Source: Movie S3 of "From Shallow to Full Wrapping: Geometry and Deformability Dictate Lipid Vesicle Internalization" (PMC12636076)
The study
The authors make giant unilamellar vesicles (GUVs) of different sizes, cell-free lipid membrane sacs, and make them attract each other with a nonadsorbing polymer (polyacrylamide, 0.25 wt %) that causes depletion adhesion. They compare the shapes with simulations to test how vesicle size, excess membrane area and deformability matter.

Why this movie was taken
To follow one small and one large vesicle over time, with the polymer in the outer solution. If it is Movie S3, the small vesicle has a reduced volume of 0.98 (1 is a perfect sphere; lower is more deformable). Single-channel confocal fluorescence in grey shows the membranes; overlapping membranes look brighter. The bright spots and small objects inside the vesicles are not identified. The printed clock runs from 0.0 to 7.7 s. Scale bar 15 µm.

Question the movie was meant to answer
How do the positions and shapes of the two vesicles change, if at all, over time?

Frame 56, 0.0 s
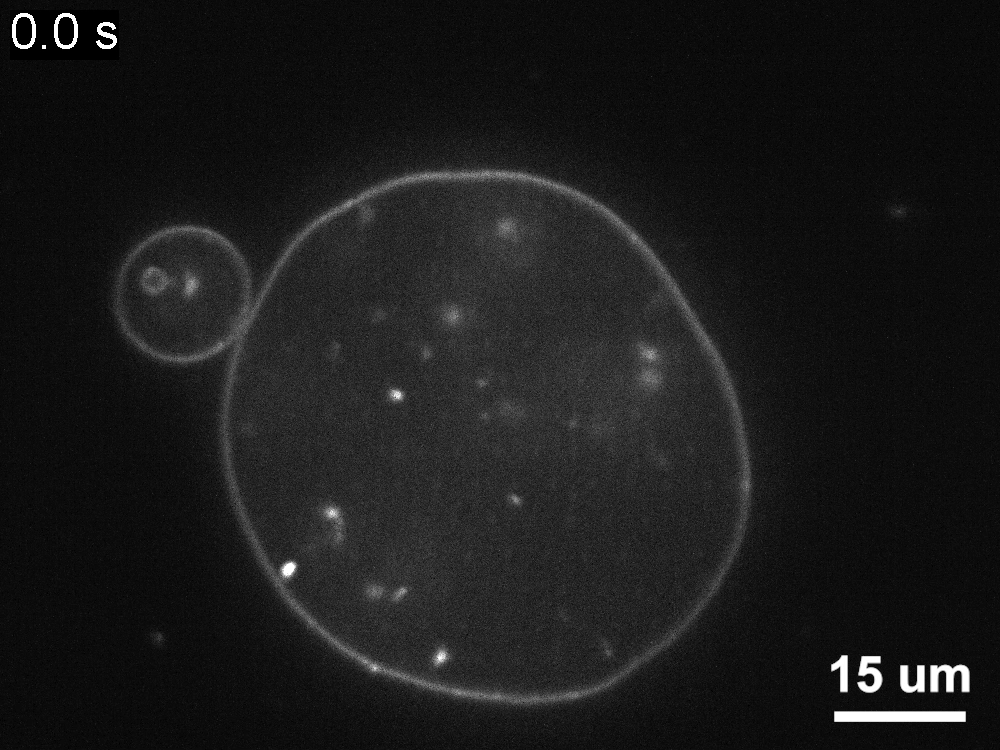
Two giant unilamellar vesicles, cell-free sacs of a single lipid bilayer, sit side by side in a polymer solution. The bilayer bends easily but barely stretches, so each vesicle can change shape only by drawing on membrane area beyond what is needed to enclose its volume as a sphere. Polyacrylamide does not stick to the lipid. Its coils are excluded from the thin gap between two close membranes, and the osmotic pressure of the polymer outside then pushes the membranes together. Spreading the contact gains adhesion energy but costs bending, and tension once spare area runs out. The experiment asks how this balance plays out when one partner is small and nearly spherical and the other is large.

At 0.0 s the small vesicle, about 15 µm across, is almost circular, which fits little spare area. The large one, roughly 60 µm across, has a gently uneven outline with flatter stretches, so it probably holds slack membrane. Their membranes meet only along a short patch, with no obvious indentation of the large vesicle. One frame cannot show whether they are already bound or merely touching; early adhesion is likely. Both enclose smaller bright bodies, at least one a ring that looks like a trapped vesicle.

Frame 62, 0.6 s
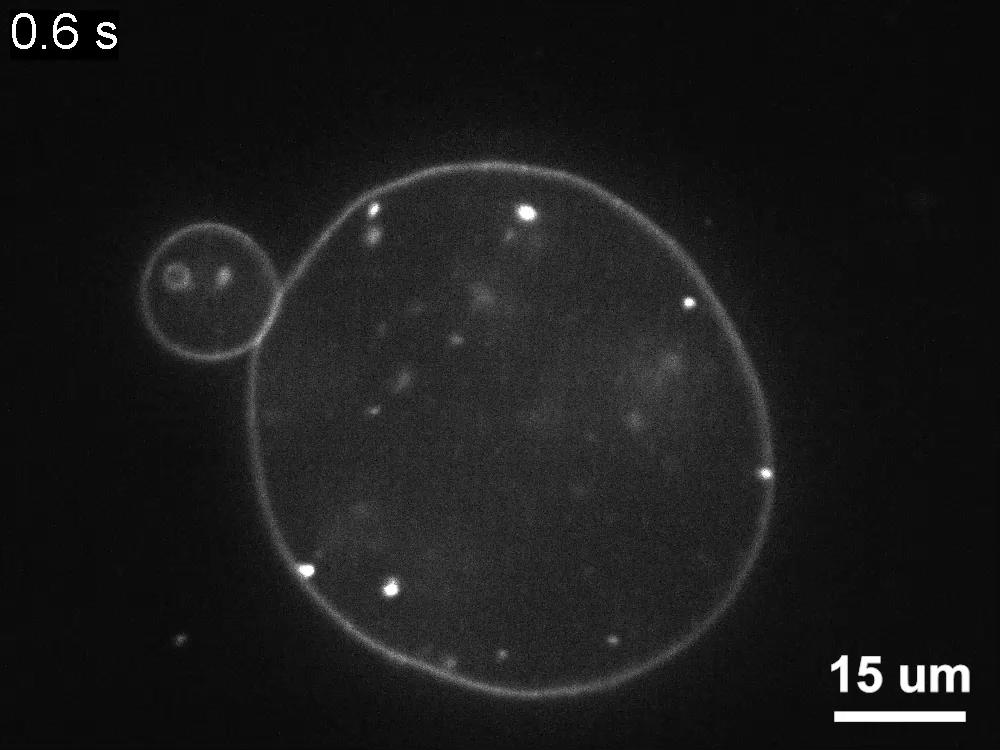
The two vesicles are now clearly adhering, and their contact is spreading. The short touching patch has become a brighter, sharper shared stretch about 6 µm long, as expected where two bilayers lie too close to resolve. The large vesicle gives way more: its wall flattens beside the contact and turns abruptly at the contact's edges, while the free outline of the small vesicle stays nearly circular. This fits the small vesicle having little spare area and the large one having slack to lend. Depletion attraction is probably zipping the membranes together from the edges, slowed by the need to squeeze water out of the gap; a slight change in focal level could exaggerate the gain.

Both vesicles and an outside particle shift sideways together, so that jump is the stage or bulk flow, not attraction. The enclosed bodies rearrange within the lumens, consistent with diffusion in fluid, though some only enter or leave the optical plane.

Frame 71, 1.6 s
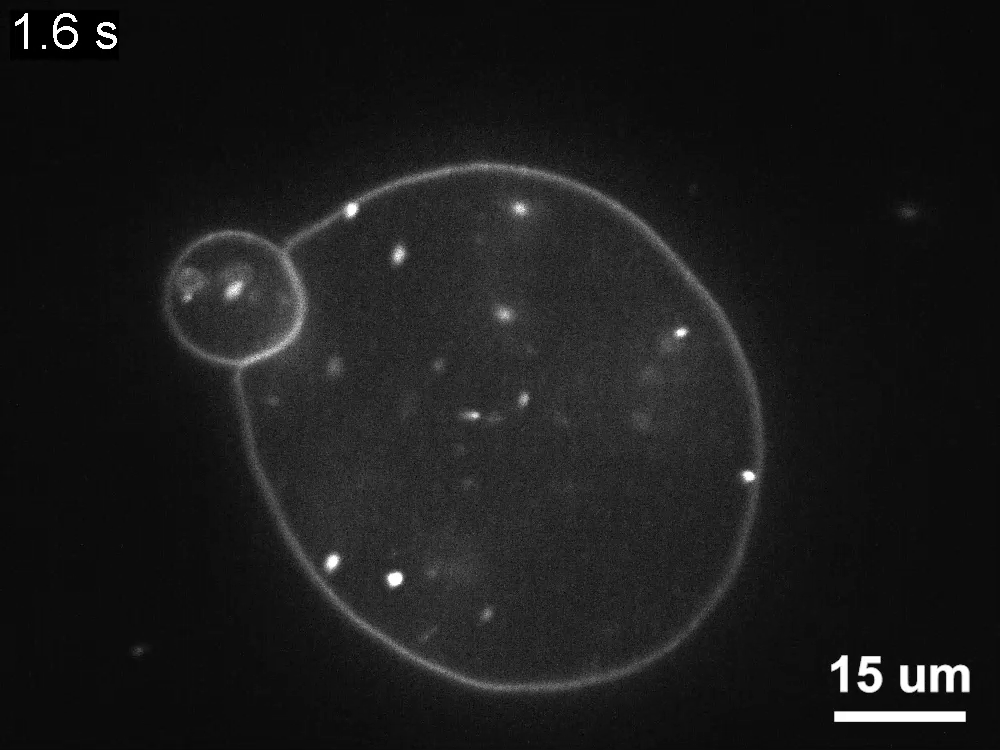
The large vesicle is now wrapping the small one. In one second the shared membrane grows from about 6 to roughly 16-17 µm, over a third of the small vesicle's outline. It also changes from almost straight to an arc bowing into the large vesicle. The small vesicle stays nearly round, with slight flattening in the contact, while the large one takes on the small one's curvature. That is the expected outcome when only the large partner has much spare area.

The pair also becomes about 4 µm shorter end to end, so the small vesicle is sinking in as well as being covered. The large vesicle's flanks straighten and meet the small one at sharp corners, giving it a blunt teardrop shape; adhesion is probably drawing out its slack and raising its tension. The contact lengthens progressively, making a focal shift an unlikely explanation. Drainage of the gap and fluid flow around the vesicles probably limit the speed.

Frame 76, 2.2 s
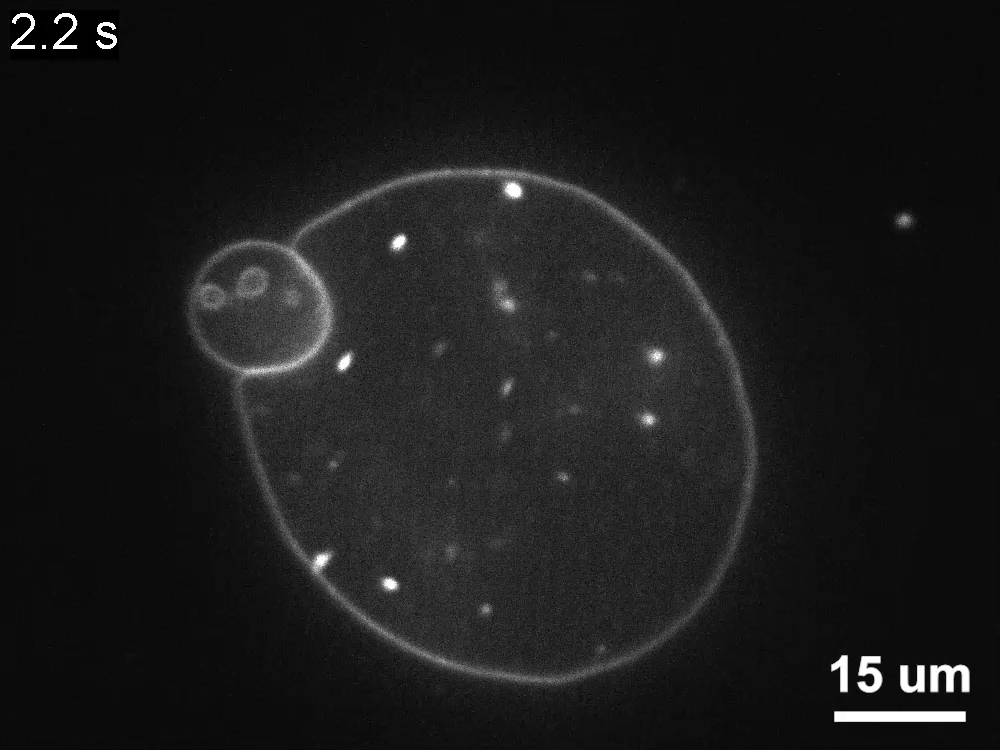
The large vesicle has now wrapped nearly half of the small one. The shared, brighter membrane lengthens from about 17 to 22-23 µm of the small vesicle's roughly 49 µm outline, and both of its edges creep around toward the outer side. The pace is close to that of the previous second, so adhesion energy still appears to outweigh bending and tension, and the large vesicle has not visibly run out of slack.

The small vesicle moves about 3 µm deeper into its partner and stays nearly round, at most slightly squashed along the contact. The large vesicle's flanks now curve near the contact edges, the upper one slightly concave, probably because its bilayer cannot bend infinitely sharply as it follows the small vesicle. The wall between them remains continuous, so this is wrapping without visible fusion. Two ring-like bodies in the small vesicle become clear, which supports trapped vesicles, though they may simply have come into focus.

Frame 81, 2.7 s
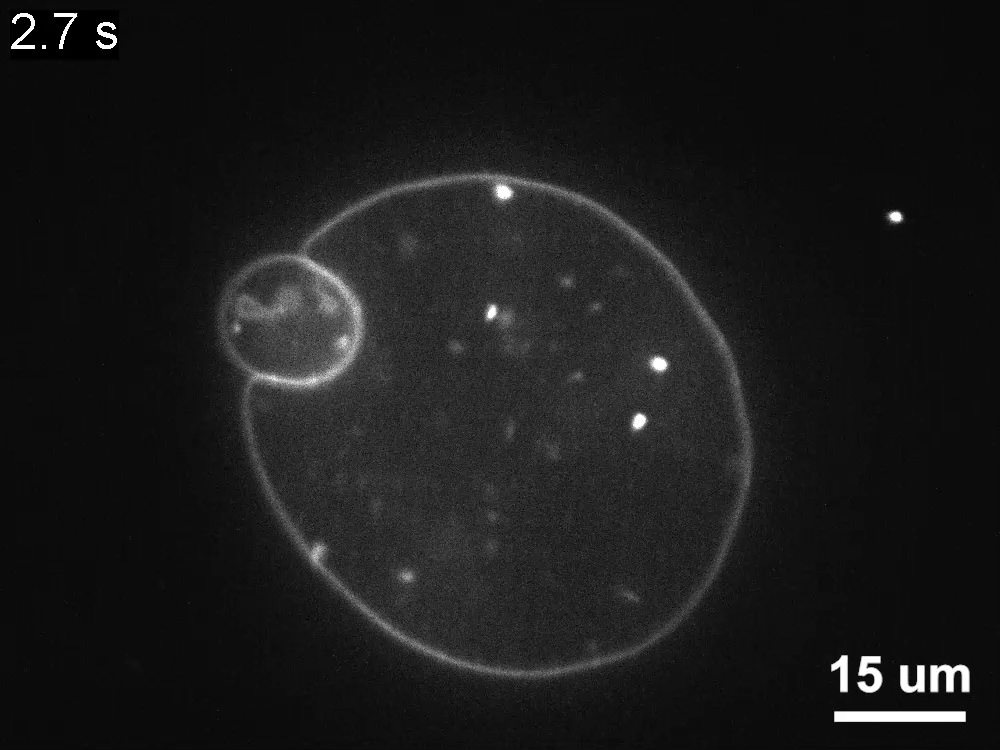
The large vesicle has wrapped past the small one's equator, so the small vesicle is now more inside than outside its outline. The bright double membrane covers about 200° of the small vesicle's rim, or 27 µm, up from about 170°, and the gap between the contact edges is just starting to narrow. The contact grows at much the same steady rate, with no stall at the halfway point. Because the small vesicle keeps its near-round shape, each new patch of the large membrane takes on roughly the same curvature at roughly the same bending cost, while adhesion keeps paying it back.

The small vesicle sinks about 4 µm deeper. The large vesicle's flanks now round over into shoulders beside it, so the earlier teardrop form is fading, and its free outline looks slightly smaller. That fits membrane being drawn into the contact, although a focal change could contribute. The dividing wall still shows no break. The trapped ring-like bodies blur, probably by leaving focus.

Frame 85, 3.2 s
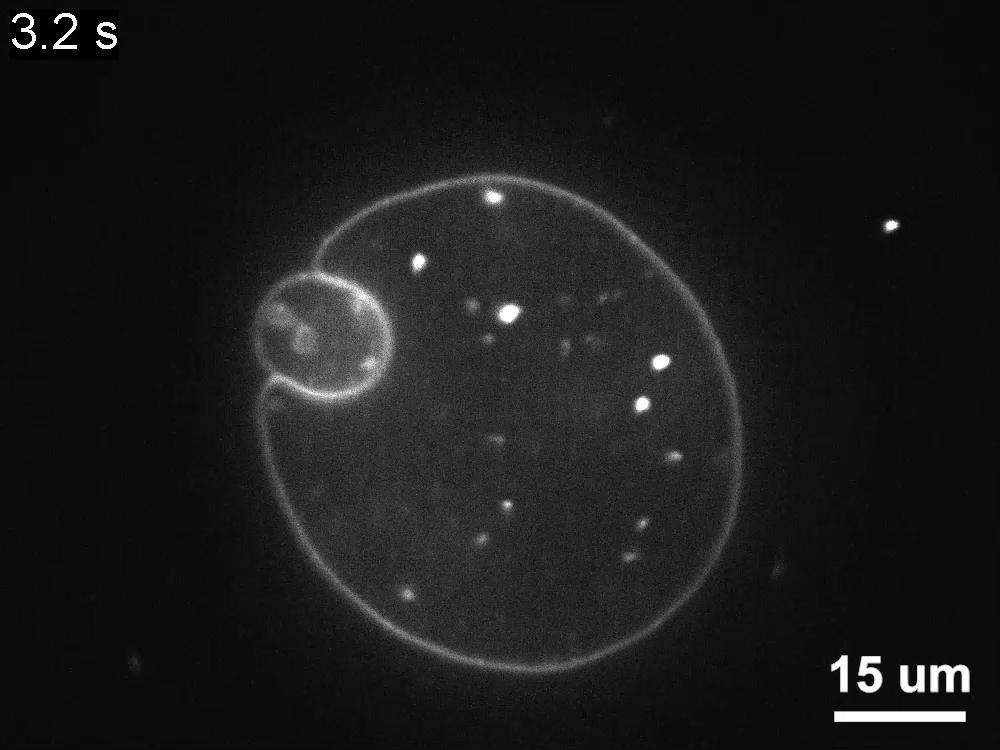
The large vesicle keeps engulfing the small one at about the same pace. The bright double membrane now covers roughly 230-240° of the small vesicle's rim, about 30 µm, and if the wrapping is symmetric about its axis that is some 70-75% of the small vesicle's surface. The small vesicle sinks another 4 µm and barely protrudes past its partner's flank, while the mouth between the contact edges narrows from about 15 µm, nearly the small vesicle's full width, to 13 µm.

Beside this mouth the large membrane now turns back toward the small vesicle, most clearly at the lower hooked shoulder. It is probably starting to form a neck, where opposing curvatures can partly cancel and keep the bending cost low. The large vesicle also becomes 2-3 µm narrower, consistent with giving up slack, though its shape out of plane is unknown. The small vesicle's own section shrinks slightly, from about 15 to 14 µm across, so the optical plane has probably begun to leave its equator. The wall between the vesicles remains unbroken.

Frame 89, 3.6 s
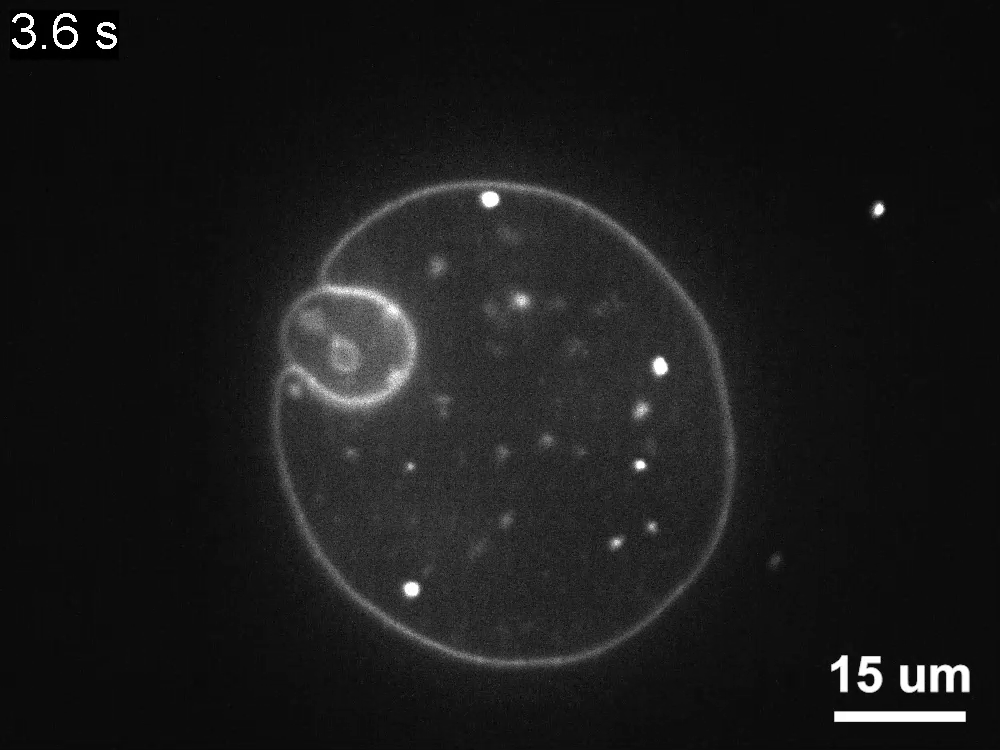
The large vesicle is now closing around the small one like a drawn purse. The bright double membrane covers roughly 270° of the small vesicle's rim, about 33 µm, up from 30 µm, so wrapping continues at much the same pace, and if it is symmetric about its axis some 80-85% of the surface is covered. The small vesicle sinks about 3 µm deeper, and the mouth narrows from 13 to 10 µm. The small vesicle's section has shrunk again, to about 13.6 µm across, so the plane probably cuts it off-centre and the true mouth is somewhat wider.

The small vesicle now yields visibly. Its uncovered cap curves more tightly than the rest, and its side straightens into the lower contact edge, making it slightly pear-shaped. The advancing edge is probably squeezing it at the mouth, spending its little spare area to ease the bend where the large membrane folds back. The large vesicle shrinks in outline another 2 µm and looks rounder, consistent with slack being used up. The unbroken wall still keeps the small vesicle topologically outside the large lumen.

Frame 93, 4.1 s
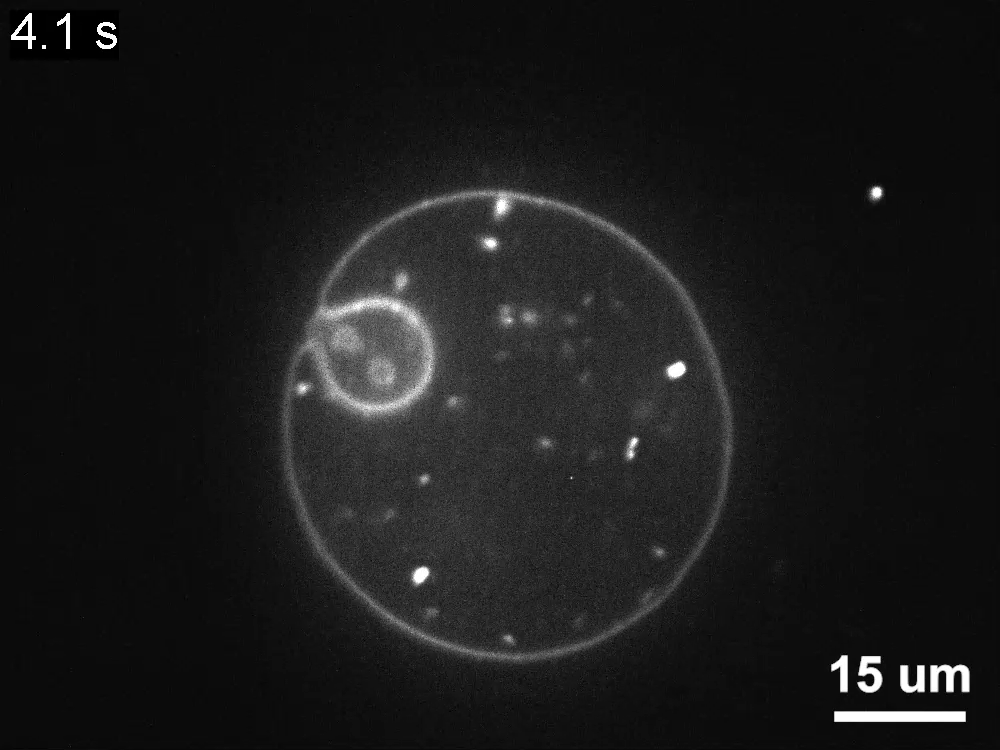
The large vesicle is pinching its opening into a narrow neck around the small one, bringing engulfment close to complete. In this section the mouth shrinks from about 10 to 3.5-4 µm, roughly one and a half times as fast as before. Part of that speed is geometry: past the equator, each further step of wrapping closes the opening more. Part is probably the view, because the small vesicle's section shrinks to about 12-13 µm while its rim thickens, as happens when the plane slides off its equator. A plane that misses the mouth's middle shows too small an opening, so the true mouth may still be several micrometres wider.

The small vesicle sinks another 3 µm and becomes a teardrop, its rear still round and its sides tapering, even slightly hollowed, into the mouth, where a small dim cap remains uncovered. An off-centre cut through a round vesicle would stay round, so the taper is a real deformation. It is probably spending its little spare area to fill the neck, because the large membrane cannot fold back sharply. At the neck that membrane curves oppositely in two directions, so bending cost stays modest as the opening narrows.

The large vesicle shrinks by another 1.5-2 µm and rounds up, consistent with slack passing into the wrap. The dividing wall stays continuous, and the mouth is still visibly open.

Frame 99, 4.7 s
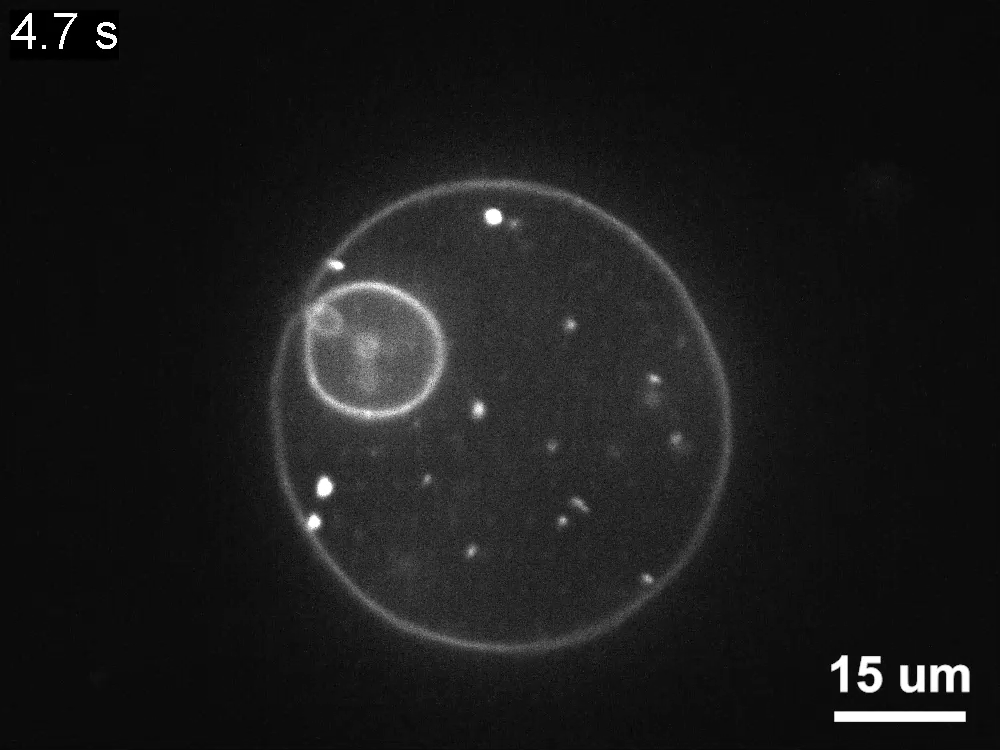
The large vesicle has now closed its mouth around the small one, to within what the microscope can resolve. The opening still visible at 4.1 s is gone at 4.4 s, when the plane returns to the small vesicle's middle. In between, the plane has slid off the neck and shows the rim parted from the wall, so closure is timed only to within these 0.3 s. A bright rim then surrounds the whole small vesicle, as expected if its own bilayer and the large vesicle's lie together all the way round. The small vesicle still touches the large wall at one point, where that wall keeps a slight kink. A narrow neck probably persists there: adhesion can draw a neck tight, but severing it requires fission of the large membrane, which these frames cannot establish. In vesicles that engulf droplets reversibly, the wrapped membrane stays joined by a closed, nanometre-wide neck [PMC11187966].

The small vesicle has lost its teardrop taper and is nearly round, with only a faint corner at the neck. It probably no longer has to fill an open mouth. Its apparent growth from 12 to about 15 µm comes mostly in one step, as an outside particle and many enclosed bodies change focus together, so it reflects the shift in optical plane rather than swelling.

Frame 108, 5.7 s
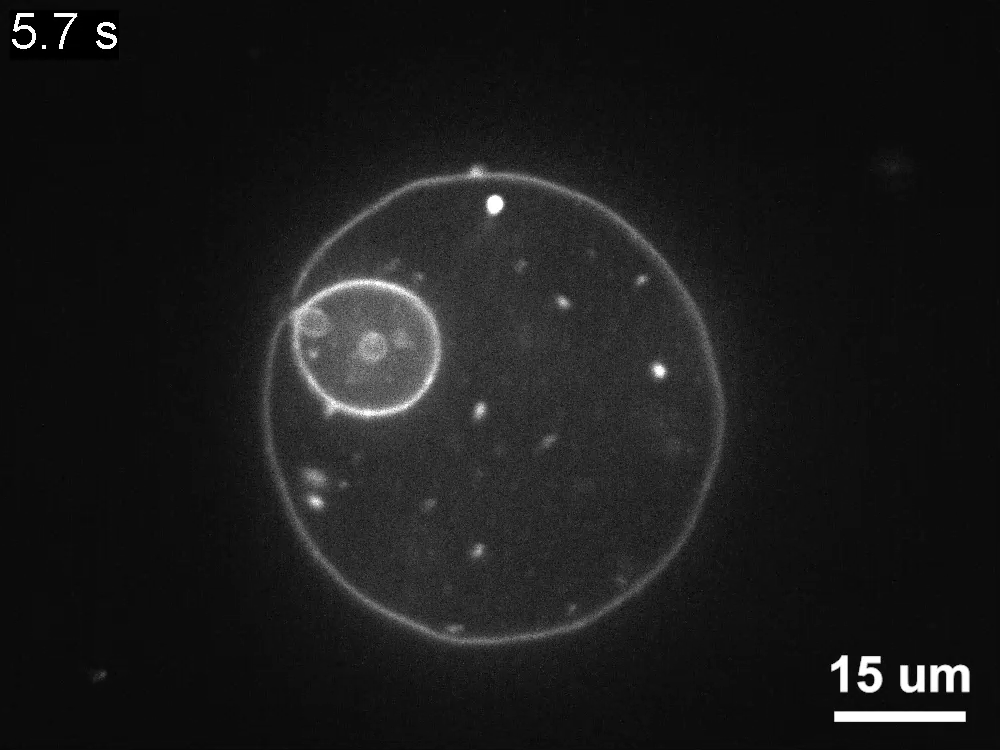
The engulfed pair has reached a plateau: the small vesicle is fully wrapped but still attached to its partner's wall. A continuous bright rim surrounds it throughout this second, and the large vesicle keeps its roughly 52-53 µm width. With no uncovered small-vesicle membrane left to resolve, adhesion has little more energy to gain by drawing in area. The large outline still flattens and rounds again in places, so it probably retains some slack; wrapping likely stopped because it was complete, not because tension stalled it.

Where they meet, the large wall keeps an inward kink, and the small vesicle's nearby corner becomes clearer, stretching it slightly to a lemon shape. This strengthens the case for a persistent narrow neck, although it may simply lie better in focus. Staying put alone proves little, since a body this large would diffuse only a fraction of a micrometre in a second. Unidentified specks touch the wrapped rim at changing places, without visibly disrupting it.

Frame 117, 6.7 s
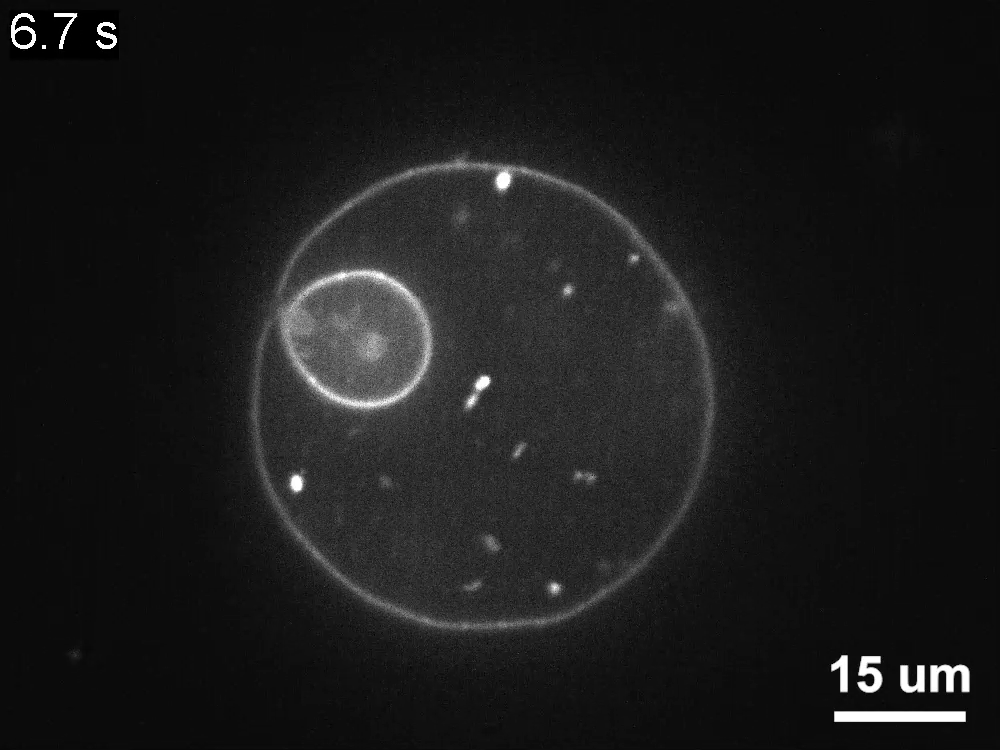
The engulfed state holds for another second: the small vesicle stays fully wrapped and keeps its place against its partner's wall to within about half a micrometre. The bright rim remains unbroken, and the large vesicle still measures about 52-53 µm across, so no further membrane uptake, release or fusion is visible. The pair drifts about 2 µm, and an outside particle moves the same way, so this is flow or stage drift rather than vesicle motion.

The large vesicle's wall flickers beside the attachment: its flanks flatten and round again within tenths of a second, and the inward kink deepens and shallows without a lasting trend. Such shape changes at constant size are what a slack bilayer shows, so the large vesicle probably still has area to spare after paying for the wrap. The small vesicle stays about 10% longer than wide, with its long axis pointing at the attachment. That favours a surviving connection, though a neck too thin to resolve and a severed one would look alike here, and the trapped ring-like bodies blur as the focus shifts slightly.

